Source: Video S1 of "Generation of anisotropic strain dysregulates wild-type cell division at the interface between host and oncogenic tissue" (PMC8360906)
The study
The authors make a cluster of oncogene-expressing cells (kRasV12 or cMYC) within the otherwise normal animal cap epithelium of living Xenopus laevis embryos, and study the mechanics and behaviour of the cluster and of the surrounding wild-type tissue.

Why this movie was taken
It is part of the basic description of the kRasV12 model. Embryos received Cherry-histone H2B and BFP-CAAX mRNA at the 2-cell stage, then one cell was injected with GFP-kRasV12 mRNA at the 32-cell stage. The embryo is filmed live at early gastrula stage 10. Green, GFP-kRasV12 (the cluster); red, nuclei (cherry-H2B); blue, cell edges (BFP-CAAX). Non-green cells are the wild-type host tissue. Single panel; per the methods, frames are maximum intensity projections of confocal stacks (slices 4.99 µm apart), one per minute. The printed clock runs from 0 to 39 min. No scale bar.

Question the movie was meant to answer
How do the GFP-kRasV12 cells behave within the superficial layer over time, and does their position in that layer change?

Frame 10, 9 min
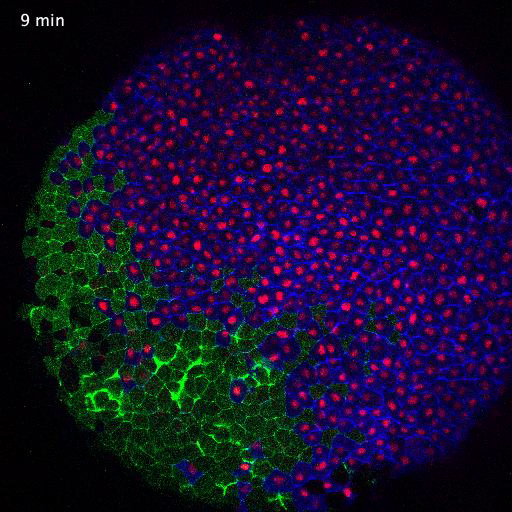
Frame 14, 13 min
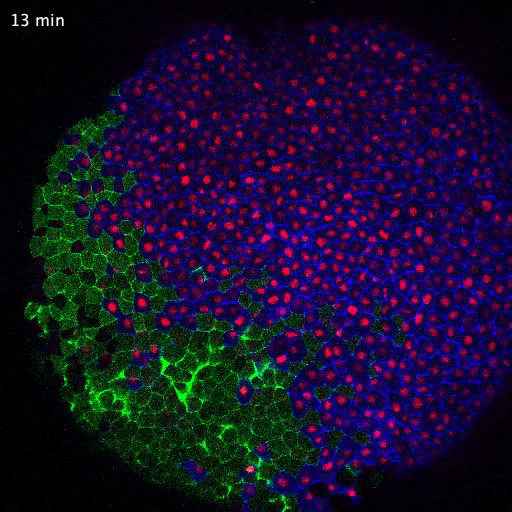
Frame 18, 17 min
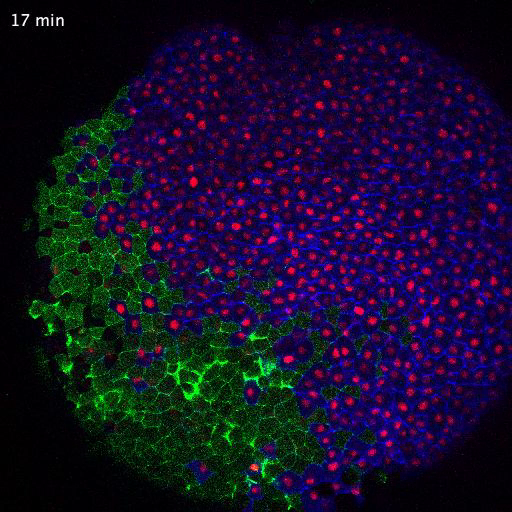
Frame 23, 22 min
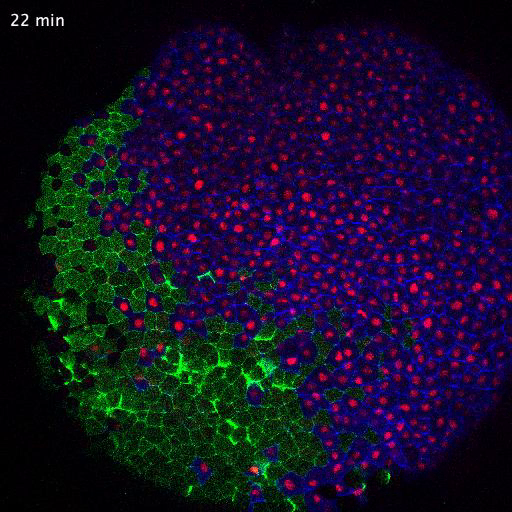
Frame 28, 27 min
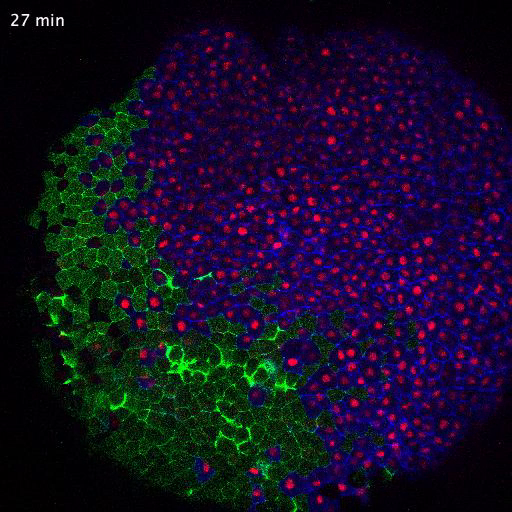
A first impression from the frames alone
An isolated GFP/CAAX figure among host cells appears, sharpens into a bracket and bar, then disappears. Frames: speckled streaks at about frames 8-10 condense into a line by 12 and a multi-armed bracket by 22-25. They flatten to a bar by 28-29, thin by 32-33 and are gone by about 37. No rounded body lies above. Inference: an isolated kRasV12 cell may be narrowing its apex and sinking below the layer, which would be basal loss rather than apical extrusion. Alternatively, a deep kRasV12 cell may be pushing a protrusion up between host cells and then withdrawing it. Either would be a change of layer position that the main patch does not show. The compact form and strong double label differ from the broad, dim isolated kRasV12 cells nearby.

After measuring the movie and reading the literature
Oncogene-labelled slivers flicker between normal surface cells
In one frog embryo, two bright slivers of oncogene-labelled membrane appear between normal surface cells, and one is seen to change shape and vanish within about half an hour; a buried oncogene cell poking up between its neighbours is the likeliest cause, but depth could not be tested.

The tests that would settle this cannot be run: the movie is a projection without depth, there is no junction marker, and there is no membrane-GFP control movie.

The frog animal cap at this stage is a tight surface sheet over looser deep cells. The first reader noted one bright figure among normal cells that appears and disappears. It is real. After stabilising on host nuclei, speckles at frames 8-11 become a bar, a bracket, a thick bar and a dot, and are gone at frame 37. Net green rises from 2-6 to 33 at frame 23 and returns to zero. Two dim kRasV12 cells nearby do not follow it. A second figure among host cells grows from frames 32-33 and is still growing at the end. So appearance is seen in 2 of 2 figures and disappearance in 1 of 2, all in one embryo.

Two parts of the reader's account fail. The blue label is not special, since blue rises as much with green inside the CAAX-poor patch. Nor is the main patch free of such changes: 51 of 168 sampled boxes hold a bright spell that starts and ends within the movie, a rough figure.

What causes it is inferred. Sinking of a surface cell is less likely, because no clear apex precedes the figure and total signal grows sixfold. A deep cell's membrane rising between host cells fits better, and Fig S1G shows kRasV12 cells beneath the surface. Against this, a weak diffuse signal is already present in frames 4-7; the flanking host nuclei part from 16.5 to 20.4 px and then close to 15.3 px as the figure goes; and one of them fades. Those changes fit a wedge, but equally a host gap opening over a GFP border, or a closing apex. I hold the deep-cell reading at about 55%.

The passages I read do not mention these figures, but Fig 1C of another kRasV12 embryo prints several similar still bars. The GFP control panel shows none obvious, though free GFP is a poor comparison, and the cMYC movie's GFP is nuclear. Normal deep cells are known to protrude towards the surface layer without joining it (PMC4865533). The likeliest conclusion is a known behaviour seen in a new setting; any effect of kRasV12 is untested.

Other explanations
(a) Superficial kRasV12 cell narrowing its apex and leaving basally, about 17%. For: paper reports basal loss; ends as a dot; flanking nuclei approach at the end; weak diffuse signal in frames 4-7. Against: no clear initial polygon, sixfold rise in total signal, figure 2 also starts from weak signal.
(b) Unchanged GFP border or deep cell made visible as host cells tilt, thin or part (curvature, pigment, optical section, nearby division), about 24%. For: projection of 4.99 µm slices; dividing host nucleus nearby in frames 16-22; host nuclei part then approach, and one fades. Against: 2 of 2 nearby dim cells do not change in step; arms are remodelled, not just dimmed. It still implies subsurface GFP.
(c) Shed membrane, debris or cytokinetic remnant, about 3%: final dot for; repeated border-following reshaping against.
(d) Imaging or compression artefact, about 1%.

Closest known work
PMC4865533 (Szabó et al. 2016), opened, passages read. Same: Xenopus epiboly; deep cells protrude with strong bias to the superficial layer, filmed through an unlabelled superficial layer ex vivo; deep cells appear and disappear from view and do not invade it. Differs: no oncogene; no signal shown wedged between superficial cells in an intact embryo. Left as new: 1 complete and 1 incomplete transient figure between host cells beside a kRasV12 clone, in one embryo.
PMC8664939 (Fadul et al. 2021), opened, passages read. Same: KRasV12 cells leave basally, pinching off the apex. Differs: a visible apex and constricting ring, not seen here.
PMC6224566 (Src cells, zebrafish), not opened, abstract in a check: apical extrusion with mitosis; differs.
PMC8360906: source paper.

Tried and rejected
My earlier statement that the flanking nuclei stay 17-19 px apart was wrong and is withdrawn: recomputed from a check they range from 15.3 to 20.4. Tracking of all bright blobs gave 360 fragmented tracks including the printed clock; not used. Host-zone detection by local GFP cover recovered both figures but also flagged patch-edge spots near x 154-165, so it is not a count of events. Lower-right rim structure not counted: dark, curved edge. Checks framed too low.

